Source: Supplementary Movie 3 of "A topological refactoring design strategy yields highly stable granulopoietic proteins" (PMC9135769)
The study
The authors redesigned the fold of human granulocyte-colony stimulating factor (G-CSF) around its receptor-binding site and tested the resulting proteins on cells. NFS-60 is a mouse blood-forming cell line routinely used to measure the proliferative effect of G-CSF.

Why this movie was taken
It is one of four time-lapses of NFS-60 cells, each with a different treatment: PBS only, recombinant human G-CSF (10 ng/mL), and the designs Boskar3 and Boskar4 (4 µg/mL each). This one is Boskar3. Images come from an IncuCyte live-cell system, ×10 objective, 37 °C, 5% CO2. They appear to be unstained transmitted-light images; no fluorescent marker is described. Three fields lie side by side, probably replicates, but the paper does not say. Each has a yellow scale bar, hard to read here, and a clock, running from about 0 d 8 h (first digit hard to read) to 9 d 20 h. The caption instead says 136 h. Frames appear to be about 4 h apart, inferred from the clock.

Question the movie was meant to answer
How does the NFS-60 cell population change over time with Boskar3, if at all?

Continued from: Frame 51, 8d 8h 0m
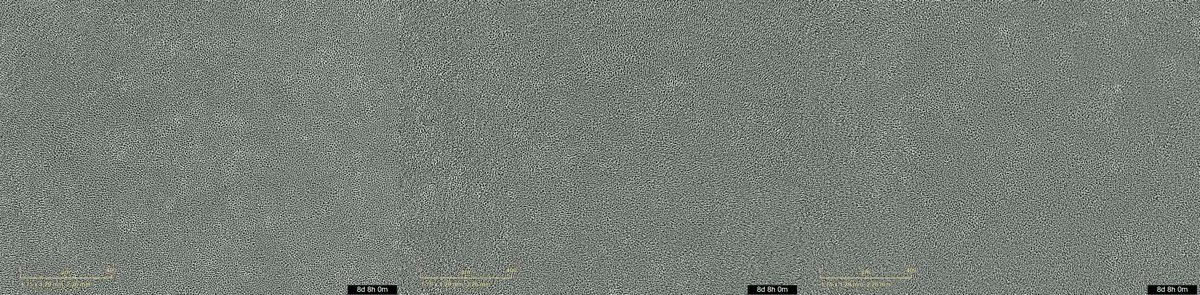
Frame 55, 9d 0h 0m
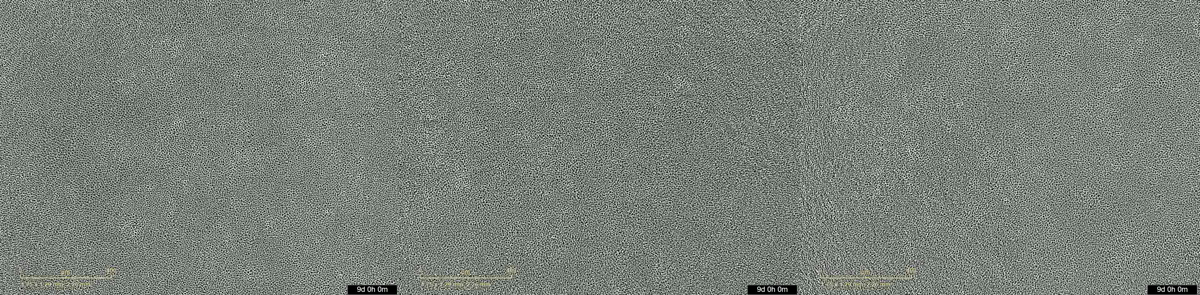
The NFS-60 population shows no measurable change in number over these 16 h: cells keep a full, crowded layer in all three fields, with no new bare floor or spreading debris. Survival signalling, probably through Boskar3-bound G-CSF receptor, therefore has not visibly failed by nine days on the clock.

Along the side of the second field next to the third, the cell layer takes on a coarse, slanted grain that strengthens until 8 d 20 h, then weakens within 4 h as a similar grain becomes stronger in the adjoining part of the third field. Cells streaming or being pushed into line could look like this, but the compact clump nearby in the second field holds its place throughout, and round, loosely attached cells have little reason to align. Uneven focus is likelier, so this should not count as piling or movement.

The stationary clump still fits slowed division, though hidden stacking or births balanced by deaths remain possible.

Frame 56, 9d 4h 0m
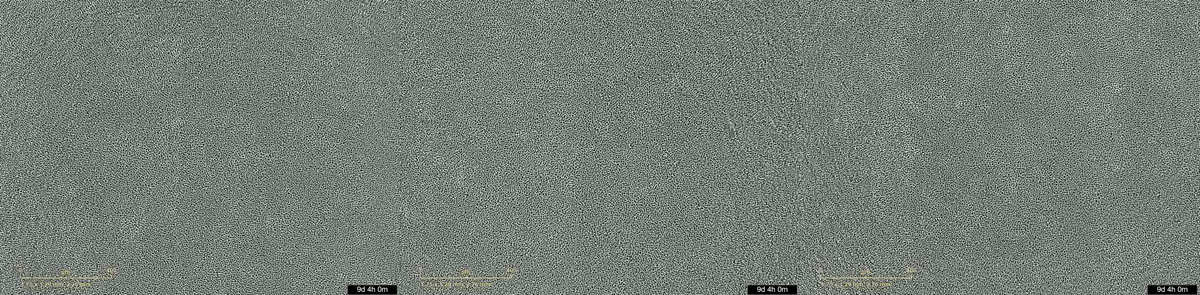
The NFS-60 population shows no measurable change in number over these 4 h. Cells still fill the floor of all three fields, with no new gaps or spreading debris, so survival signalling, probably through Boskar3-bound G-CSF receptor, has not visibly failed.

The small pale clumps of probably piled cells fade in the first field, and so does the compact clump in the second that I used as a landmark, while soft pale patches become more apparent in the far half of the third. Loosely attached upper cells could be dispersing or gathering, but opposite changes in separate fields within one interval fit uneven focus better. The coarse grain also strengthens again along the side of the second field next to the third, another reversal too quick for cell gain and loss.

With that clump now hard to pick out, this interval adds nothing to the case for slowed division. Hidden stacking, or births balanced by deaths, remain possible.

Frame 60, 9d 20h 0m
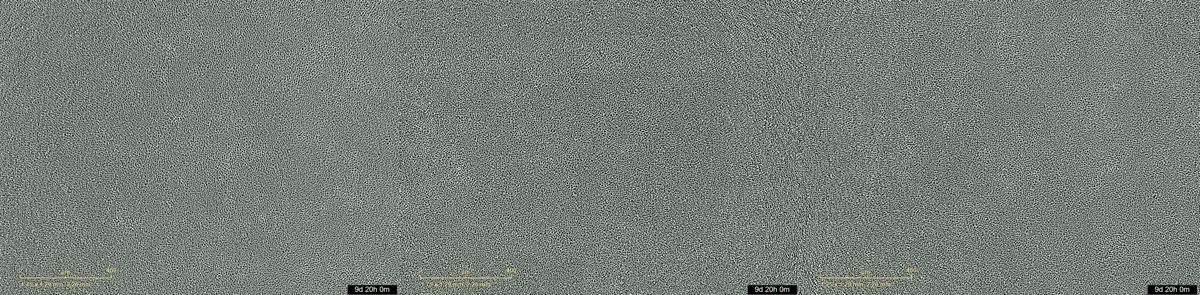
The NFS-60 population shows no measurable change in number over these last 16 h: cells still cover the floor of all three fields, tightly packed, with no new gaps or spreading debris. The coarse grain in the second field weakens, strengthens until 9 d 16 h, then weakens again within 4 h, and the third field's soft pale patches also come and go. Cells could hardly be gained and lost that fast, so uneven focus remains the likelier cause.

Over the whole movie, a sparse population grew to fill the floor and probably began stacking, then kept its cover for days. In the companion PBS movie, cells shrink, fall in number and never fill the floor, so leftover factor cannot explain this growth. Boskar3 therefore probably engages the G-CSF receptor productively, sustaining division and survival. Cells given G-CSF filled the floor about two days sooner from the same starting number, so growth here is slower, although one dose of each cannot rank their potency. A late plateau from nutrient or ligand depletion is plausible, but hidden stacking or births balanced by deaths would look the same.

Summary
NFS-60 cells need a cytokine signal to survive and divide. In other work, G-CSF pairs its receptors, and the attached JAK kinases then activate STAT, Ras-MAPK and PI3K pathways. With Boskar3, the population starts sparse, as separate round cells (0 d 8 h). Cell number rises only about 8% by 20 h, is about one and a half times the start by 1 d 16 h and about two and a half times by 2 d 20 h, a doubling time near 38 h in this second stretch. Cell islands widen and fuse in all three fields, and gaps close where they lie, which favours local division over drifting. From about 3 d 16 h, cells probably pile up as free floor runs out. The last open areas narrow steadily and fill by about 6 d 12 h. The layer then keeps its cover to 9 d 20 h, without new bare floor or spreading debris. Division may slow late, probably through nutrient or ligand depletion, but stacking, or births balanced by deaths, would look the same. Most rapid late texture changes reverse within hours and are probably focus effects.

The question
The population clearly expands with Boskar3, from sparse cells at 0 d 8 h to a nearly full, probably stacking layer by 4 d 12 h; it completes its floor cover by about 6 d 12 h and keeps it to 9 d 20 h. In the companion PBS movie, cells instead shrink and their number falls by about a quarter, mostly in the first two days, so the growth depends on Boskar3 and not on leftover factor. The receptor is not tested in this movie, but NFS-60 cells lacking the G-CSF receptor do not respond to related designs (PMC7755208), so Boskar3 probably signals through it. Growth is slower than with G-CSF, whose cells, from the same starting number, double in about 17 h once under way and fill the floor about two days sooner, despite the 400-fold higher mass dose of Boskar3. Single doses cannot give potency. Growth after about 4 d 12 h is hard to measure, and unlabelled cell cover does not establish viability. Durations follow the clock; the caption's 136 h matches the length of the PBS movie, so it probably does not describe this longer one.

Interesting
1. Cells increase only slightly until about 20 h, then faster. Cells given G-CSF or Boskar4 show the same delay, so it is probably a general re-entry into the cycle after plating or factor removal, not slow receptor signalling by Boskar3. Confidence is moderate. Early EdU labelling and phospho-STAT5 measurements would show whether the receptor signals well before cells divide.

2. Once growth starts, it runs at about half the speed seen with G-CSF. In other work, the related single-domain Boskar4 has only one receptor-binding site, whereas G-CSF has two (PMC12628175); if Boskar3 is similar, inefficient receptor pairing could explain slower cycling, but a dose below saturation or partial cell death would also do so. Confidence is high for the rate difference, low for its cause. Dose series with receptor-pairing, EdU and death measurements would separate these.

3. Cells keep filling gaps and probably pile up despite touching neighbours, so contact does not appear to stop their cycle promptly. Confidence is moderate for continued growth under crowding, lower for stacking. Confocal stacks with nuclear and EdU labels would show whether packed cells still divide.

4. The full layer keeps its cover for over three days, while its pale clumps fade gradually, as they also do with G-CSF and Boskar4. A fade this slow and general is more than focus flicker; the cells may be levelling into an even stack or losing contrast as medium runs down. The fine pattern of individual cells keeps changing, usually more than among the shrunken unfed cells, which makes an inert layer less likely. Confidence is high for cover, low for cause. Viability and caspase dyes, and late medium change, ligand washout or receptor blockade, would separate these.

